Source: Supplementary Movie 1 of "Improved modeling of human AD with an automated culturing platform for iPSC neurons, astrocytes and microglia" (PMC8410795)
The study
The authors build an automated culture system of human iPSC-derived neurons, primary human astrocytes and human iPSC-derived microglia, add synthetic soluble amyloid-beta 42 (Aβ42) species to model aspects of Alzheimer's disease, and study how the cells respond.

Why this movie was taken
It is part of the work on how microglia handle Aβ; a companion movie shows human CD14-derived macrophages for comparison. Human iPSC-derived microglia are filmed in phase contrast (grey) after treatment with 5 µM soluble Aβ42 species, 5% labelled with HiLyte-555 (red). Red reports labelled Aβ wherever it is, inside or outside cells; it does not mark the microglia. Single panel, Incucyte Zoom imaging, one image every 30 min for about 7 days; the printed clock runs from 0d 0h 0m to 7d 3h 30m. The movie legend gives a 10X objective, the methods give 20X; there is no scale bar.

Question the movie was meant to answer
How do microglia behave over a week with labelled Aβ, and where and when does the red signal appear or change relative to the cells?

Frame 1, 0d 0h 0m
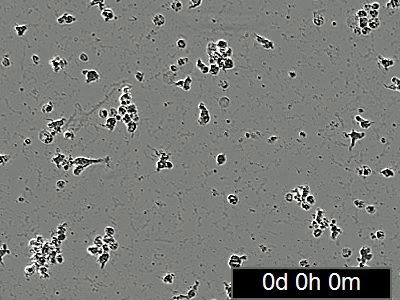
Human iPSC-derived microglia, the brain's resident phagocytes, sit here without neurons or astrocytes, so whatever happens to the Aβ42 depends on them and on the peptide's own chemistry. From other work, microglia crawl and probe with actin-driven processes, take up soluble Aβ by endocytosis and aggregates by phagocytosis, and send both to lysosomes, where fibrillar Aβ is degraded slowly. At micromolar concentration Aβ42 can also self-assemble outside cells. The experiment asks whether labelled peptide becomes concentrated inside microglia, on their surfaces or between them, and how the cells behave as it does.

At the start no HiLyte-Aβ signal is visible on cells or in the spaces between them. With only 5% of the peptide labelled, dispersed soluble species probably lie below detection, so this does not mean Aβ is absent; it means none has yet been concentrated enough to see. The microglia are sparse and varied: many are compact and rounded, singly or in grape-like clusters, while a few extend short processes or a long, polarised body, showing adhesion and probable motility. Several pale, low-contrast discs may be thinly spread or dying cells, and the fine specks could be debris; a single frame cannot settle either.

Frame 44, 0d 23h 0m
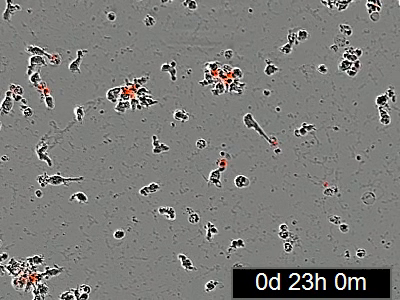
The microglia and the Aβ42 come together at a few shared sites, and these sites begin in two different ways. For about 11 h the cells crawl, and their clusters break up and regroup, with no clear HiLyte-Aβ; the first specks appear beside cells between 11h 30m and 12h 30m. At the right central site, a drifting cluster settles by about 10 h and label appears inside it by 14 h. At the left central site the order is reversed: a speck sits beside one or two cells at 12 h, holds its place, and a group gathers around it only from 14h 30m. So cells can precede the label, and a small Aβ focus can precede, and perhaps recruit, the crowd. By 23 h both have brightened into irregular cores ringed by microglia.

Most single microglia and the open surface stay dark, so Aβ may nucleate or be compacted at cell surfaces. One elongated cell now ends on a labelled speck that has lain at that spot since about 17 h, so it is gripping the speck, not carrying it. These images cannot separate internalised Aβ from Aβ packed between cells. In the study's companion movie, pHrodo-tagged Aβ, which brightens in acidic compartments, lights up single microglia within hours, before plaque cores form, so dark cells here need not be idle.

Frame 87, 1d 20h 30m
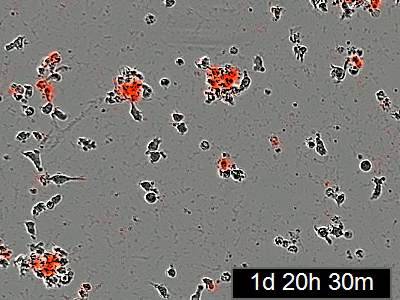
The microglia surround fixed Aβ deposits that are building up while the cells around them keep moving. In the two central clusters, separate labelled patches expand and merge fairly steadily over about 21 h into broad cores, roughly four times larger on the left and ten times on the right, studded with dark, cell-like bodies. Around these cores, microglia extend, retract and change places, and by 1d 20h 30m the left cluster is more compact. The anchored core and mobile rim suggest a growing aggregate that cells contact and perhaps compact.

A smaller deposit forms a halo around a rounded body that stays put while changing neighbours touch it. It is probably an immobile or dying cell coated with Aβ, though internal label is possible. The elongated cell noted earlier has let go by 0d 23h 30m, and its labelled spot stays behind and grows. Most mobile cells are still dark, so any uptake they make is below detection here, or the peptide is quickly processed. New cell-associated deposits toward the edges show that accumulation is spreading to more sites.

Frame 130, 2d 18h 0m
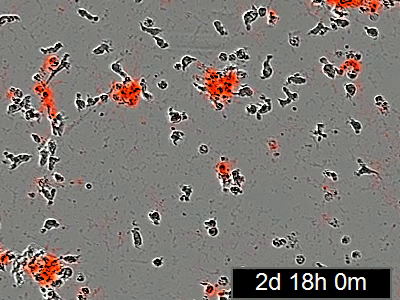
Aβ42 keeps accumulating at the established deposits while the microglia at their edges turn over. Since 1d 20h 30m the two central cores have each grown by about half and the left strand has more than doubled, as separate patches join while cells pull or crawl along it. Label on open surface has also roughly doubled. The cores acquire fine, radiating fringes, which could be fibrillar Aβ growing outward or material drawn out by tugging cells. Around them, cells attach by tapered ends, stretch outward, round up and are replaced within hours.

The microglia also probably clear a cell body. The long, label-tipped cell below the left strand has stayed in place since the start and is still there at 2d 16h. Several microglia swarm over it at 2d 16h 30m and 2d 17h, and by 2d 17h 30m its spindle-shaped body is gone, leaving a granular remnant and the faint Aβ that lay along it. Phagocytosis of a dead or dying cell would explain this, though detachment is possible. The Aβ left behind was adherent, so the cells removed the body far more completely than the peptide.

Faint label between the central cores persists as two microglia stand beside it. Most roaming cells remain dark.

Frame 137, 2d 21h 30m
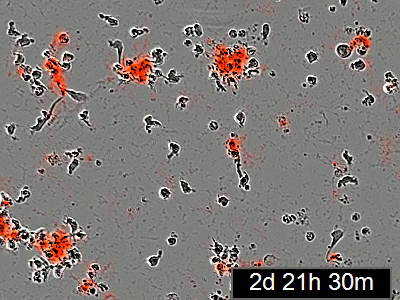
The microglia keep visiting the Aβ deposits in short bouts, with little net change in the deposits. Over 3.5 h the cores keep their outlines and spacing (their shared shift is stage drift), while cells beside the left central core gather, fan out and disperse. More cells pack along the lower edge of its neighbour and some stay there. At the haloed body, a compact group gives way to one cell stretched out on a thin tail, and two elongated cells now converge on the lower tip of the left strand. Such stretching suggests strong adhesion, perhaps with pulling.

The faint label between the central cores is still there, and slightly stronger, after the two microglia beside it leave; another cell is on it now. Near the right edge, microglia also cross faint label and leave a patch behind. Brief contact therefore does not visibly remove surface Aβ, though small-scale uptake remains possible.

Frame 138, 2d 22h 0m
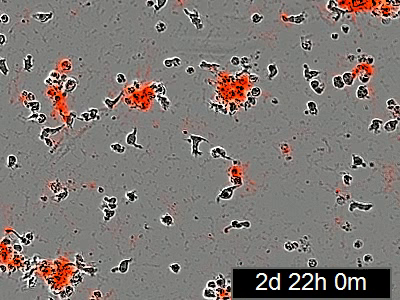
The microglia remodel their contacts with Aβ within half an hour, far faster than the deposits change. The field has shifted, so the large labelled deposit along the top has come into view rather than formed, and the central cores keep their shape and spacing.

At the haloed body, the long thin-tailed attachment is gone. A cell now grips its lower side by a short taper, probably the same cell after its tail contracted, while another touches the opposite side with a fine process. At the left strand's tip, the two long cells have given way to shorter, branched or rounded ones. Between and below the cores, a spread, three-cornered cell lies beside faint label that persists. These changes fit rapid actin-driven protrusion and contraction, though cell identities are uncertain across the gap.

No deposit visibly moves or shrinks, so the pulling suggested earlier neither dislodges nor clears Aβ detectably here.

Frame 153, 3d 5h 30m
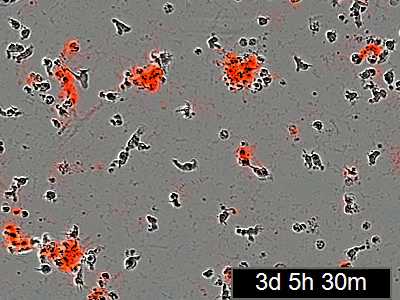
The microglia are using small, surface-bound Aβ deposits as anchor points, holding on while their bodies swing and reshape around them. Below the haloed body, a labelled spot keeps its place relative to the larger deposits while an attached cell lies to one side on a thin tail, rounds up, stretches above the spot, returns to the tail, hangs below and finally sits on the other side. This may be one tethered cell or several in turn. Either way, the tip label is adherent Aβ rather than cargo, and the repeated stretching fits strong adhesion plus actomyosin pulling. Near the lower-left deposits, another spot gripped by a tapered cell stays put after that cell is replaced by two rounded ones.

The left strand looks more continuous, partly because cells have uncovered it and partly because it is still growing. Over these 7.5 h the left central core enlarges by about a tenth, the right one hardly at all, and faint label on open surface increases by roughly a third or more, including the patch between the cores despite several further visits. Any removal by the cells is therefore slower than deposition.

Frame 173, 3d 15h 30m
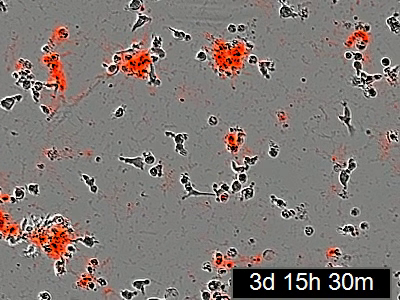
The microglia are redistributing among long-lived Aβ deposits rather than staying evenly spread over all of them. Cells ring the lower-left deposit throughout, and by 3d 14h 30m to 3d 15h 30m they crowd densely along its upper edge, while the right central core loses most of the cells packed on its lower right. Local adhesion, chemotactic signalling or cell-to-cell contact could drive this gathering. The left central core still grows by nearly a tenth and the right one slightly, so crowding and visiting do not visibly consume Aβ.

At the anchored spot below the haloed body, one cell stretches away on a thin tail at 3d 7h and again at 3d 9h; from 3d 10h a changing group gathers beside and over it. From 3d 14h 30m a rounded cell sits there with label within its outline, but the spot has not moved, so covering is as plausible as engulfment. The haloed body, nearly bare at 3d 12h, is partly wrapped again. Faint label between the central cores persists after its visitors leave, further weakening the case for rapid clearance.

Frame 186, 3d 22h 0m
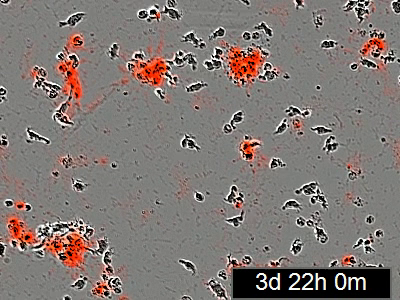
The microglia keep patrolling the same Aβ deposits, arriving in groups and dispersing within an hour or two, which fits transient adhesion better than progressive engulfment. Cells surround a small deposit to the right of the haloed body at 3d 17h 30m, leave it bare by 3d 18h 30m and flank it again now. At the lower-left deposit, the crowd partly shifts to the lower side, then masses again along the upper edge.

The labelled spot below the haloed body behaves differently. As the visiting group thins, a rounded body is left sitting on the spot from about 3d 20h, with label against and partly within its lower half, and it keeps its place while other cells come and go. It resembles the haloed body: a cell that has settled, and perhaps died, on the Aβ. Label inside it, coating it or lying under it cannot be told apart here.

Cells leaving the haloed body's lower side expose faint label there, which persists; a cell now overlaps its upper side, so its altered outline need not mean removal. Microglia also gather between the central cores, possibly moving from one to the other, while the cores barely change. Any uptake still does not visibly reduce the deposits.

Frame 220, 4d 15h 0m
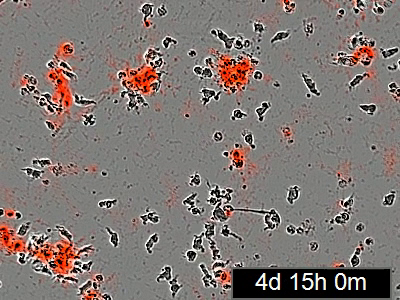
The microglia are shuttling between neighbouring Aβ deposits and pulling on them hard, while most labelled mass stays in place. Cells mass on the haloed body's lower right by 4d 1h, link it to the anchored spot below at 4d 3h 30m, and one stretches away on a thin tail at 4d 6h 30m. Faint label still fans out on that side after they leave. It has been increasing gradually since day 3, which favours slow fibril growth or deposition, though traction may have spread some of it.

At the anchored spot, where the rounded body keeps its place, a cell now ends a straight tether several cell lengths long, consistent with a taut membrane process under actomyosin tension. The spot shifts little, if at all, relative to the larger deposits, so its attachment holds. More cells line up from it toward the deposit below, perhaps by contact or chemotactic guidance.

Beside the left central core, groups form and thin from one half-hour to the next, with almost none there at 4d 9h, so this is a relay of visits and not one lasting group. The left core creeps up in size while the right one has stopped growing. At the lower left, the deposit and its neighbour have joined into one continuous band.

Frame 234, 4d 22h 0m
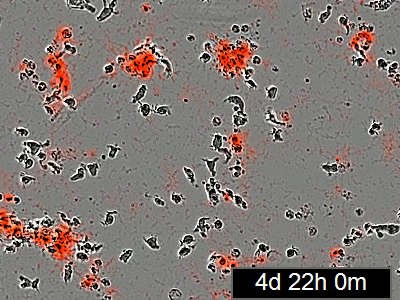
The microglia are physically bridging neighbouring Aβ deposits, then letting go, without visibly shrinking them. The long tether at the anchored spot is gone by 4d 16h while the spot remains, as expected if the cell detached or its membrane process recoiled. At 4d 19h 30m a chain of cells joins that spot to the haloed body, while a small-bodied cell with long, thin arms spans the left strand and left central core; by 4d 21h that span has gone. A faint labelled line also lies between those two deposits. It follows a track in the surface that has been visible in phase contrast since the first frame, before any label, so Aβ is probably collecting on an existing scratch or residue, and the cells need not have drawn it out.

Cells stream off the lower-left deposit at 4d 19h 30m, scatter, and a group surrounds the faint patch above it by 4d 22h; some may be the same cells. Both deposits persist.

Several rounded, mostly dark bodies meanwhile keep their places relative to the deposits, probably quiescent or dying cells, so vigorous movement is not universal.

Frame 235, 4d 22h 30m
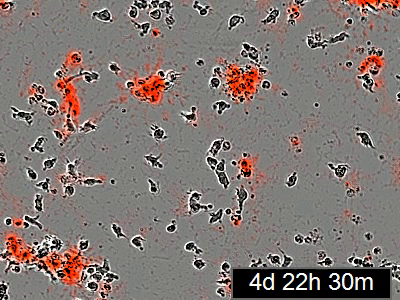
The microglia can let go of one Aβ deposit and re-engage others within a single half-hour, while the deposits keep their spacing once the stage shift is discounted. The arc of cells along the upper and right edge of the left central core has largely gone, leaving a few rounded cells and one ruffled cell. The core and the faint label radiating from it remain, so this contact did not strip the Aβ. Cells beside the small deposit right of the haloed body have also left it in place.

Elsewhere, a cell stretches from the left strand on a thin process, another hangs from the anchored spot by a tapered tail, and a three-armed cell has placed one foot on the labelled speck between the cores. Such fast reshaping fits actin protrusion and actomyosin contraction around adhesive Aβ.

A few rounded cells beside the right core and above the haloed body keep their places, supporting a less motile, possibly dying population.

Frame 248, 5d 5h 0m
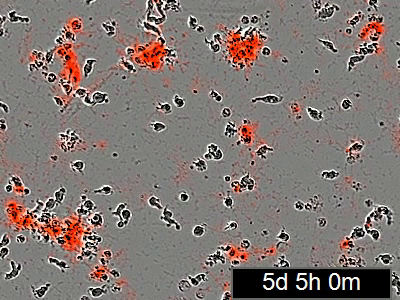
The microglia repeat cycles of stretching, contracting and regrouping on anchored Aβ, and still visibly shrink none of it. At the spot below the haloed body, a long cell spans toward that body at 5d 0h 30m. A compact group follows by 5d 1h 30m, a tapered cell hangs below at 5d 4h, and a compact group is back by 5d 5h. This fits repeated actomyosin contraction against an attachment that holds, though individual cells cannot be followed.

Elongated cells also line up toward the left central core at 5d 4h and reach its upper edge from above by 5d 5h, perhaps following one another by contact or chemotaxis. At the lower-left deposit the crowd thickens and overlaps more of the label, so its narrower look probably reflects covering. A tight, granular group likewise hides part of the faint patch above, while the label beside it persists.

Deposits newly visible along the bottom entered with the stage shift.

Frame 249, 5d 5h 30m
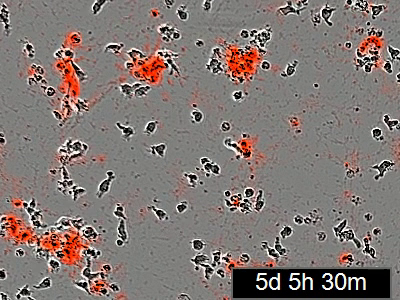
The microglia redistribute within half an hour, and by stepping off the lower-left deposit they show that its Aβ was hidden rather than consumed. The crowd along its upper and right sides thins, and label in the middle reappears as a broad, continuous band, supporting the covering explanation for its narrower look at 5d 5h. A few cells now trail from it toward the small deposit below.

At the faint patch above, the granular group loosens into a ring-like cluster, with more cells strung out beneath it; label beside it persists. Some of these cells may have come from the lower-left crowd, but that is a guess across one interval. The file of cells above the left central core has broken up, while others now sit along its lower edge.

At the anchored spot, the compact group opens around label that stays put. Such quick release fits reversible adhesion and actomyosin remodelling, not completed engulfment; small-scale uptake could still go undetected.

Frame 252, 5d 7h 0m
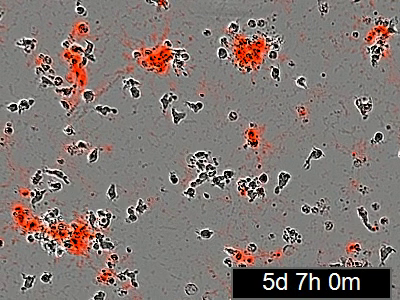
The microglia disperse from one weakly labelled site and assemble at another, while the Aβ42 they leave behind stays in place. At the faint patch above the lower-left deposit, the ring-like group unfolds into stretched cells by 5d 6h. At 5d 6h 30m a thin, straight process joins the group to a rounded cell, probably a membrane tether under actomyosin tension; by 5d 7h it is gone and only a couple of cells remain. Granular material and label persist there, confirming covering rather than clearance.

To the left of the anchored spot, a few cells become a compact group by 5d 6h, loosen, then form a larger branching cluster reaching toward the cells on that spot. Only faint label lies nearby, so cell-to-cell adhesion or chemotactic signals may recruit cells as much as Aβ mass does.

Cells also wrap the small deposit above the lower-left one and then largely uncover it, still bright. The main crowd merely shifts around its deposit's edges.

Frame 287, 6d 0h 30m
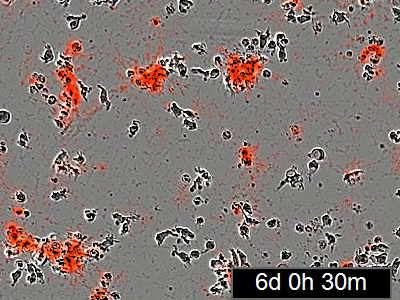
The microglia keep cycling among the same Aβ deposits over 17.5 h, without measurably reducing the large ones: both central cores hold the same area throughout. At the lower-left deposit, a cell strains away on straight, thin processes at 5d 10h, and short chains of cells lead off the same side at 5d 21h 30m, dissolve within half an hour, and form again now. This fits actomyosin traction against firmly bound Aβ, as the deposit keeps its shape.

Smaller sites also draw repeat visits. A curled group covers the faint patch above at 5d 18h 30m, largely exposes it by 5d 21h 30m, and cells cover it again now. Left of the anchored spot, the branching cluster disperses by 5d 13h, exposing faint label, and a smaller group is back there now. I earlier favoured cell signals as much as Aβ there; this return makes a role for weakly labelled Aβ more plausible.

The faint line between the left strand and left central core is still there, at about the strength it had a day earlier, although cells cross its path. Label bound along a surface track would persist in this way.

With deposition near a plateau, the label no longer grows much at the cores. Soluble peptide may be running out, or removal may roughly balance new deposition; the movie does not say which.

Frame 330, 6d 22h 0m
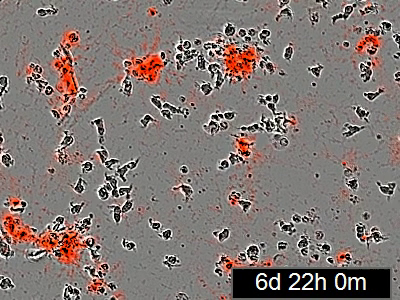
The microglia now assemble into larger groups, some with little Aβ beneath, while the major deposits remain. One reason is that there are more of them: cells on label-free surface are roughly a quarter more numerous than 22 h ago and about two and a half times as many as at 23 h. Division or migration into the field could each account for this.

Between the central cores, cells pack against the left side of the right core from about 6d 8h, fill the whole gap at 6d 12h 30m, thin by 6d 15h and crowd there again now; membership changes, but the gap stays busy longer than after most earlier visits. To the right of the faint patch above the lower-left deposit, short chains join into a branching file at 6d 18h 30m, shrink to a few cells by 6d 19h 30m, and a new branching group builds there from 6d 20h 30m on almost unlabelled surface. Cell-to-cell adhesion or chemotactic relay probably brings these groups together, though undetected peptide could contribute.

The faint line between the left strand and left central core persists. The small speck right of the patch survives a cell sitting on it at 6d 11h 30m, and is covered again now.

After nearly seven days, binding and traction clearly outpace any visible clearance; slow uptake remains possible.

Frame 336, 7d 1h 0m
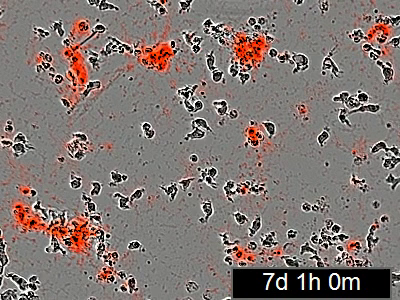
The microglia dissolve their larger gatherings within about three hours, while the Aβ42 deposits stay put once the stage shift is discounted. The branching group beside the lower-left patch balls up by 6d 22h 30m and is scattered by 6d 23h, showing that these are reversible contacts and not a lasting aggregate. The crowd between the central cores shifts and thins to a few cells by 7d 1h. Another group masses below the right core at 6d 23h 30m and breaks up within half an hour.

By 7d 0h 30m a chain of cells bridges the top of the left strand toward the left central core. At 7d 1h a rounded cell hangs off that strand on a straight, thin process, probably a tether under actomyosin tension.

Departing cells leave the small deposit right of the haloed body still labelled. The haloed body loses its visitors of half an hour earlier, and its label covers the same area as before, with the faint fan beside it intact. The rounded cells within it therefore sit in Aβ without visibly reducing it.

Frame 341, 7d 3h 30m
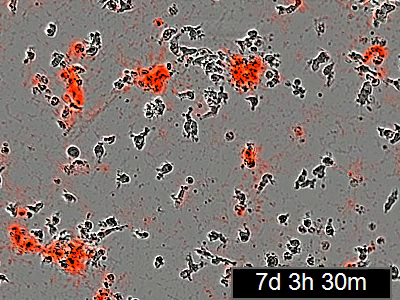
The microglia end the week still recruiting, pulling and letting go at anchored Aβ42, with no visible clearance of the large deposits. Cells mass at the upper left of the right central core by 7d 2h 30m, and by 7d 3h 30m they form a chain reaching above the left core, probably through cell-to-cell adhesion or chemotactic relay. Below that core, a branched, stretched group gives way within half an hour to a compact, granular cluster, as actomyosin contraction would produce.

At the haloed body, several tapered cells radiate from the lower side at 7d 3h and are gone half an hour later. The label they leave is undiminished, with its fan exposed, so the cells had only been covering or gripping it. The tethered cell leaves the left strand by 7d 2h, yet strand and faint line persist. Adhesion and traction are visible here; uptake is unresolved.

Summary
Microglia adhere to, pull on and gather around Aβ42 that builds up as fixed deposits. For about 11 h they crawl and regroup with no clear label. Specks appear beside cells by 12h 30m, and irregular cores ringed by cells are present by 23 h. The large deposits grow fastest over the first two to three days. The right central core grows by about half between 1d 20h 30m and 2d 18h and levels off near 3d 15h; the left core and left strand about double after 1d 20h 30m and slow only around day 4 to 5. Faint label on open surface rises about tenfold from 1d 20h 30m to the end.

From about day 2 to the end, cells visit the deposits in bouts of half an hour to hours, stretching on thin tethers (4d 15h), bridging deposits, massing and dispersing. This fits reversible adhesion with actin protrusion and actomyosin contraction. When cells leave, the label is still there, including at the haloed body, so apparent losses were covering. Some rounded cells settle on Aβ and stop moving, as at the anchored spot from about 3d 20h, and may be dying. Microglia become two to three times more numerous between day 1 and day 7, by division or immigration.

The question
The movie answers this partly. It shows where and when label accumulates: none at 0d 0h 0m, specks beside cells by 12h 30m, cores at cell groups by 23 h, then growth, fringes and spread onto open surface, with a plateau late in the week. It also shows that microglia stay motile all week, repeatedly engaging deposits without visibly clearing the large ones.

It does not establish uptake. Phase contrast cannot separate Aβ inside cells from Aβ on or beneath them, and most roaming cells look dark. The study's companion movies fill part of this gap. With a pHrodo tag, microglia show Aβ in acidic compartments within hours and before plaque cores form. Macrophages given the same peptide move little and brighten cell by cell, without forming cores between cells. So microglia probably take up Aβ here too, while much of the visible deposit lies outside them. The late plateau could reflect exhausted peptide or removal balancing deposition.

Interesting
Cell clusters and Aβ foci can each come first. The right core appears inside an existing cluster, but at the left core a speck beside one or two cells at 12 h precedes the crowd, which gathers from 14h 30m. I am confident of the order, not the cause. In mice, depleting microglia before deposition lowers plaque number, and transplanted human microglia restore plaques (PMC11621353), whereas in slice cultures microglia prevented deposits (PMC4586757). Microglia can also partly digest large aggregates outside themselves through secreted lysosomal contents (PMC12997214), which would not show here. Cell-free wells, dead cells and uptake inhibitors, with a viability dye, would test the cause.

The microglia seem able to clear a cell body better than a deposit. A cell immobile since the start is swarmed at 2d 16h 30m and gone by 2d 17h 30m, leaving its adherent Aβ. Phagocytosis is likely but not proven; a death dye and a pH-sensitive membrane label would test it.

The faint labelled line between the left strand and left core lies on a track already visible at 0d 0h 0m, leading toward the place where the left core later forms. A scratch or residue probably binds Aβ, so cells need not have drawn it out. Patterned or scratched surfaces could test this.

Microglia assemble and dissolve groups even where label is faint or absent, as at 5d 7h and 6d 18h 30m. The gatherings are clear; relay signalling, perhaps through purines or chemokines, is a guess. Receptor blockers such as P2RY12 antagonists, with tracking of individually labelled cells and Aβ-free controls, could separate signalling from adhesion.

